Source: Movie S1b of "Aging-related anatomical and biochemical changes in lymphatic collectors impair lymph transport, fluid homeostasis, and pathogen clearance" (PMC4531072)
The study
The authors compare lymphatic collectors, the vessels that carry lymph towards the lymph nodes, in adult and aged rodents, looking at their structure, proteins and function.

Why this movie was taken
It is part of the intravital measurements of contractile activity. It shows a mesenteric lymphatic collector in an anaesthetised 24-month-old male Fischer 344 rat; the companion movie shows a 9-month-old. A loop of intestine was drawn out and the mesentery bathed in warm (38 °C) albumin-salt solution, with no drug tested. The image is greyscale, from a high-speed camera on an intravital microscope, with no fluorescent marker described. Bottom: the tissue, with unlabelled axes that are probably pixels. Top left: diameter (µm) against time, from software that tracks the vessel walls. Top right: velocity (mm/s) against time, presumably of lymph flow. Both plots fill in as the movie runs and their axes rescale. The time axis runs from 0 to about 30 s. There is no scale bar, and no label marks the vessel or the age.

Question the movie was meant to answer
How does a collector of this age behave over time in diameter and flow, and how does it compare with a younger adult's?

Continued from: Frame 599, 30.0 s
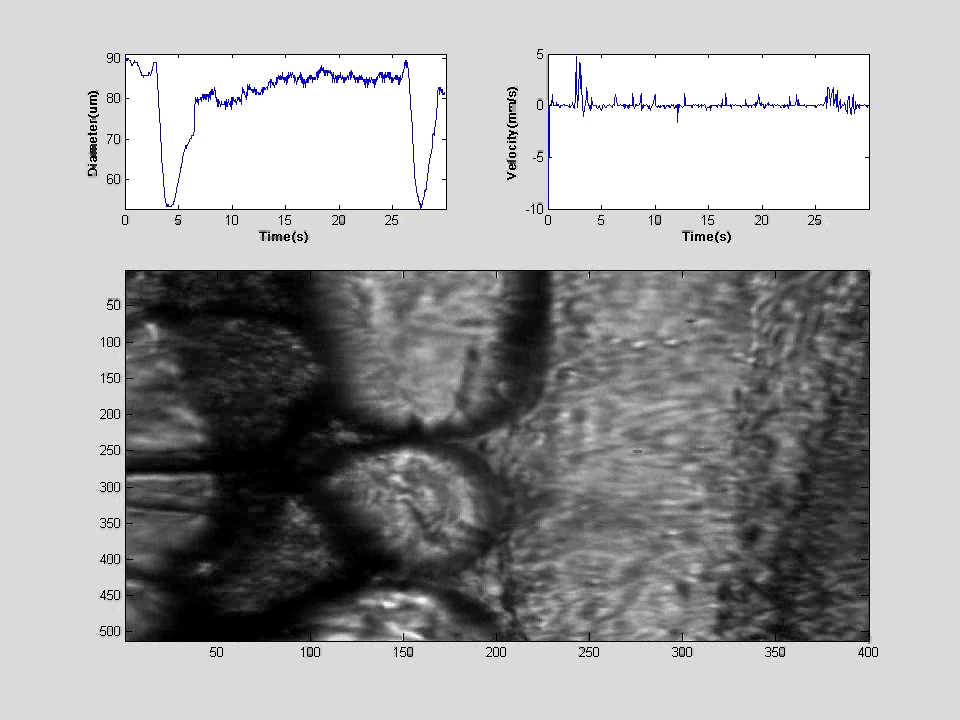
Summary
A mesenteric collector pumps because its wall muscle contracts spontaneously, expels lymph, then relaxes and refills; valves, none visible here, normally keep flow one-way. This aged segment began quiet at about 86 to 90 µm. From 2.05 s lymph surged in, past the upper adipocyte toward the lower one, and the segment widened by 3 to 4 µm. From 2.9 s its muscle shortened, pulling the adipocytes and far wall inward, to about 53 µm near 4 s. If round, the vessel ejected roughly 64% of its volume. It then reopened, with lymph running in the same direction at about 0.5 mm/s near 5 s. For some 20 s the muscle did not fire. Gentle lymph pulses of 0.15 to 0.2 mm/s, near 9 and 15 s, topped up the segment to about 85 µm, separated by slow backward creep or standstill; from about 20 s lymph stood still. Near 25.55 s lymph moved again, the segment widened to about 89 µm, and a second equally deep squeeze followed from 26.4 s, bottoming near 27.6 s with a brief reflux. It reopened to about 82 µm within 2 s.

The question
Partly answered. This collector gave two deep squeezes (about 40% narrowing) roughly 23.5 s apart, about 2.5 per minute. The 3.8 s frame shows the deep squeeze, 13.2 s the long pause, 26.6 s flow and widening before the second beat, and the 30.0 s traces both beats. The companion movie of a 9-month-old shows a narrower vessel, about 58 to 60 µm, beating four times in 30 s at intervals of 6 to 10 s (about 7 per minute), each narrowing it by only 20 to 23%. So the aged vessel fires about a third as often but squeezes deeper. If both are round, it turns over about 1.6 of its filled volumes per minute against about 2.6. Because it is wider, the volume moved per length of vessel need not be smaller. One vessel per age cannot establish an age effect, and anaesthesia, filling pressure or vessel choice could also differ, but a lower contraction frequency is the main deficit reported for aged rat mesenteric collectors in vivo (PMC5454878).

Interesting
First, lymph movement began about 0.8 s, and widening 0.6 to 0.7 s, before both squeezes. A similar stretch at 9 s, at a smaller diameter, triggered nothing. The muscle may need to pass nearly 89 µm, or a signal may be conducted from a neighbour. Fairly sure of the order, unsure of the cause. Imaging calcium in adjacent lymphangions, with step and ramp pressure changes in isolated vessels, would test it.

Second, lymph ran backward for about 0.3 s, over some 50 to 60 µm, as the second squeeze ended, then turned forward. A downstream valve may close only after a little reflux. Sure of the reversal, unsure of the valve; the first beat had too few specks to check. Filming this segment with its valves in view would test it.

Third, the velocity trace missed forward flow of up to about 0.5 mm/s in squeeze and refilling, and the gentler pulses of the pause. Its zero or negative readings therefore do not show that lymph stopped, and its lower peak in the second beat may not be real. Fairly sure, because specks could be followed; their speeds assume the picture is stretched across the vessel. Tracer beads with a calibrated scale would settle it.

